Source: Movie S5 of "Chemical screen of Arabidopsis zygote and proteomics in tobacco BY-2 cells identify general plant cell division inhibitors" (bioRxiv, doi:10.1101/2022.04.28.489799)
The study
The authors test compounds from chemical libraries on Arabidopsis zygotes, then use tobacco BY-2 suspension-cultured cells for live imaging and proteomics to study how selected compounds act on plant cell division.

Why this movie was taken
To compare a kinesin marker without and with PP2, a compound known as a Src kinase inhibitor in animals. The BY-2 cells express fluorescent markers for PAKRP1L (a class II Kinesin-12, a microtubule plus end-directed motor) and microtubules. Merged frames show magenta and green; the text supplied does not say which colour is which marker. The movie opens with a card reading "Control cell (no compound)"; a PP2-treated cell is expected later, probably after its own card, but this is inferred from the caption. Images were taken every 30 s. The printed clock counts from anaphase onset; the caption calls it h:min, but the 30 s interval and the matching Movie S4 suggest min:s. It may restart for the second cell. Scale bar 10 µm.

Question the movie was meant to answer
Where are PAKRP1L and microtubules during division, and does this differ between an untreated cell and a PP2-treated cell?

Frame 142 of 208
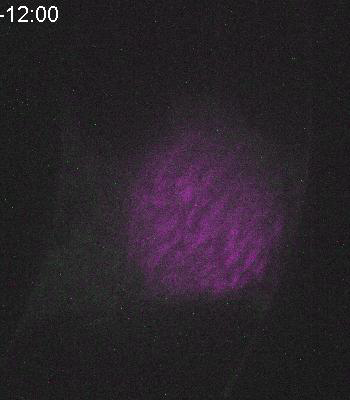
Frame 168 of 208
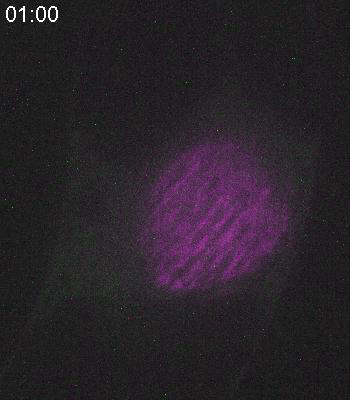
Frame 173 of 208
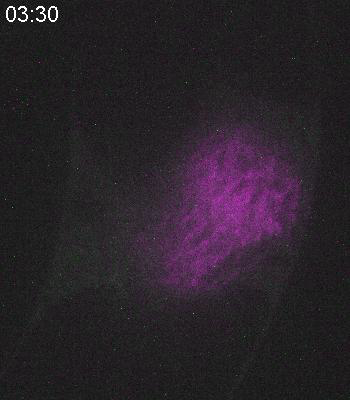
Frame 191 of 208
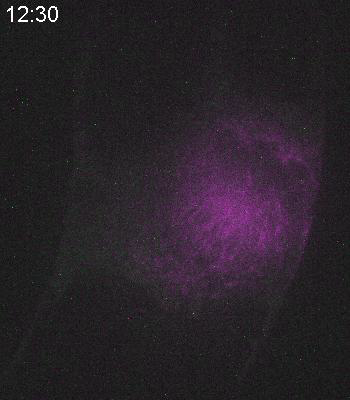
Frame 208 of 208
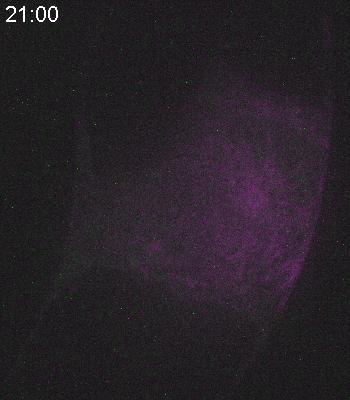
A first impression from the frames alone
Interzone microtubules condense, then come apart without visible PAKRP1L or two opposed halves. Seen: after the clock's anaphase onset, long oblique bundles condense into a bright compact mass by about 6:00, so early bundling works. The mass then loses its edge by 9:00-12:30 and becomes a dim mesh by 18:00. No PAKRP1L line appears at any time, whereas the control had one by 5:00-5:30. Inference: PP2 may spare the first, anaphase-like bundling step and block a later step that turns bundled overlaps into a stable bipolar phragmoplast. That is more specific than a general loss of microtubules. Tilt, low marker expression and a single cell limit this.

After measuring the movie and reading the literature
Inhibited plant cells start, then lose, division scaffold
In both filmed tobacco cells treated with the drug PP2, microtubules gather between the separating poles and then fade without forming the two-sided scaffold that builds the new wall, as the paper already reports; in one of the two cells, two facing halves can be seen first and then run together.

A dividing plant cell turns the remains of its anaphase spindle into a phragmoplast: two facing sets of microtubules whose ends meet at a midline, where class II Kinesin-12 gathers and the new wall starts. The reader saw that in a PP2-treated cell the microtubules condense, then come apart, with no kinesin line and no two halves.

What cannot be tested here comes first: there is one cell per movie and treatment, one optical plane, no polarity marker and no timed drug addition. Cause and mechanism stay open.

Gathering followed by fading, with no lasting two-sided array, is seen in 2 of 2 PP2 tobacco cells and 0 of 2 controls. In S5 the microtubule peak rises by a third by 7 min (control: two thirds), then spreads and dims while three quarters of the signal remains, so this is not bleaching alone. The control kinesin line scores 5.5-7.7; the PP2 cell never exceeds 2.1. A pasted control line is recovered at half strength but not at a quarter. A normal flat line is excluded; a faint or strongly tilted one is not.

The 'no opposed halves' part is not safe. The S5 spindle lies about 40 degrees oblique, the mass at 6 min sits 6 µm off centre, and a weak, axis-dependent second peak lies opposite. In S4, nearly in plane, two distinct halves are 9.3 µm apart at 5 min and merge by 10 min into one fading central mass. Controls also close, to 3-4 µm, and one keeps closing slowly; both lose their second peak only as they fade at 13-15 min. The moss PP2 cell breaks up across the cell instead of merging. Merging is thus 1 of 2 tobacco cells and 0 of 1 moss cell.

The paper reports the core: central gap present, kinesins absent, no proper phragmoplast, bundles abnormally concentrated in the cell centre. Fig 3C shows the central remnant and later diffuse tubulin; Fig 4C draws the block between nuclear separation and phragmoplast formation. The reader's inference is the authors' model with a finer label. The journal version weakens a simple kinesin-phosphorylation cause, since a phospho-mimic does not escape PP2. A 2026 paper describes phragmoplast initials dissolving into central tubulin networks without TIO kinase, and itself links this to PP2.

What is left is the spacing of the halves in one cell. I rate the finding real, partly misdescribed, and already in the source paper.

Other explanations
1. Tilt or focus gives the apparent single mass in S5 (about 55%; about 10% that it explains everything). For: axis about 40 degrees oblique, mass off-centre, far pole faint. Against: S4 PP2, nearly in plane, also ends in one fading central mass.
2. PAKRP1L line present but too dim (about 10% for a normal line; below half strength not excluded). Against: half-strength recovery and similar expression. For some diffuse binding: green-on-MT slope rises in PP2 from 0.09 to 0.17 by 11:30; bleed-through is not separated.
3. Bleaching or general MT loss (about 5%). Against: 74% of signal retained; metaphase spindle lasts over 20 min (background clock).
4. The halves are receding half-spindles and the central mass is remnant bundles, as the authors name it (about 45%). Against: at 5:00-8:00 in S4 PP2 each half is separate from the polar cap outside it. Not separable without polarity markers.
5. Upstream loss of MAP65-3 or a kinase such as TIO, with kinesin loss secondary (about 45%; overlaps 4 and the main reading). For: the phospho-mimic PAKRP1 does not escape PP2. Not tested here.

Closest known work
NEAREST: PMC9971157 (opened), journal version of this study: same cells, same sentences; adds that PP2 also abolishes localisation of a phospho-mimic PAKRP1. Left as new: only the half-to-half distances in one cell.
PMC13323771 (opened): without TIO kinase, 20 of 45 Arabidopsis root divisions form no recognisable phragmoplast; initials appear but often dissolve into amorphous tubulin networks at the cell centre. It calls PP2 'strikingly similar'. Same step and look; different perturbation and species.
PMC6747500 (opened; review): kin12a kin12b microspores do not acquire a bipolar array; MAP65-3 loss widens the midzone and abolishes PAKRP1 recruitment. Same kind of defect, by genetics.
PMC11074315 (abstract only): alpha-Aurora and MAP65-3 in phragmoplast reorganisation.
PMC3875731 (could not be opened): title only, MAP65 and phragmoplast bipolarity in moss; a lead.

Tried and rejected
Whole-frame difference-of-Gaussian peak for the kinesin line: hot pixels dominated and it did not separate control from PP2 well; replaced by median filtering plus an oriented line filter with a paste-in positive control. S5 second peak as proof of two halves: rejected (prominence 1-6 grey levels, axis-dependent, gone by 8:00). 'Controls stop at 4 µm': withdrawn, since the S5 control keeps closing to 3.1 µm. Merging as general to PP2: withdrawn, 1 of 2 BY-2 cells and 0 of 1 moss cell. S3 and S7: too coarse. A check was cut off at frame 145, so a check was used for the PP2 cell.

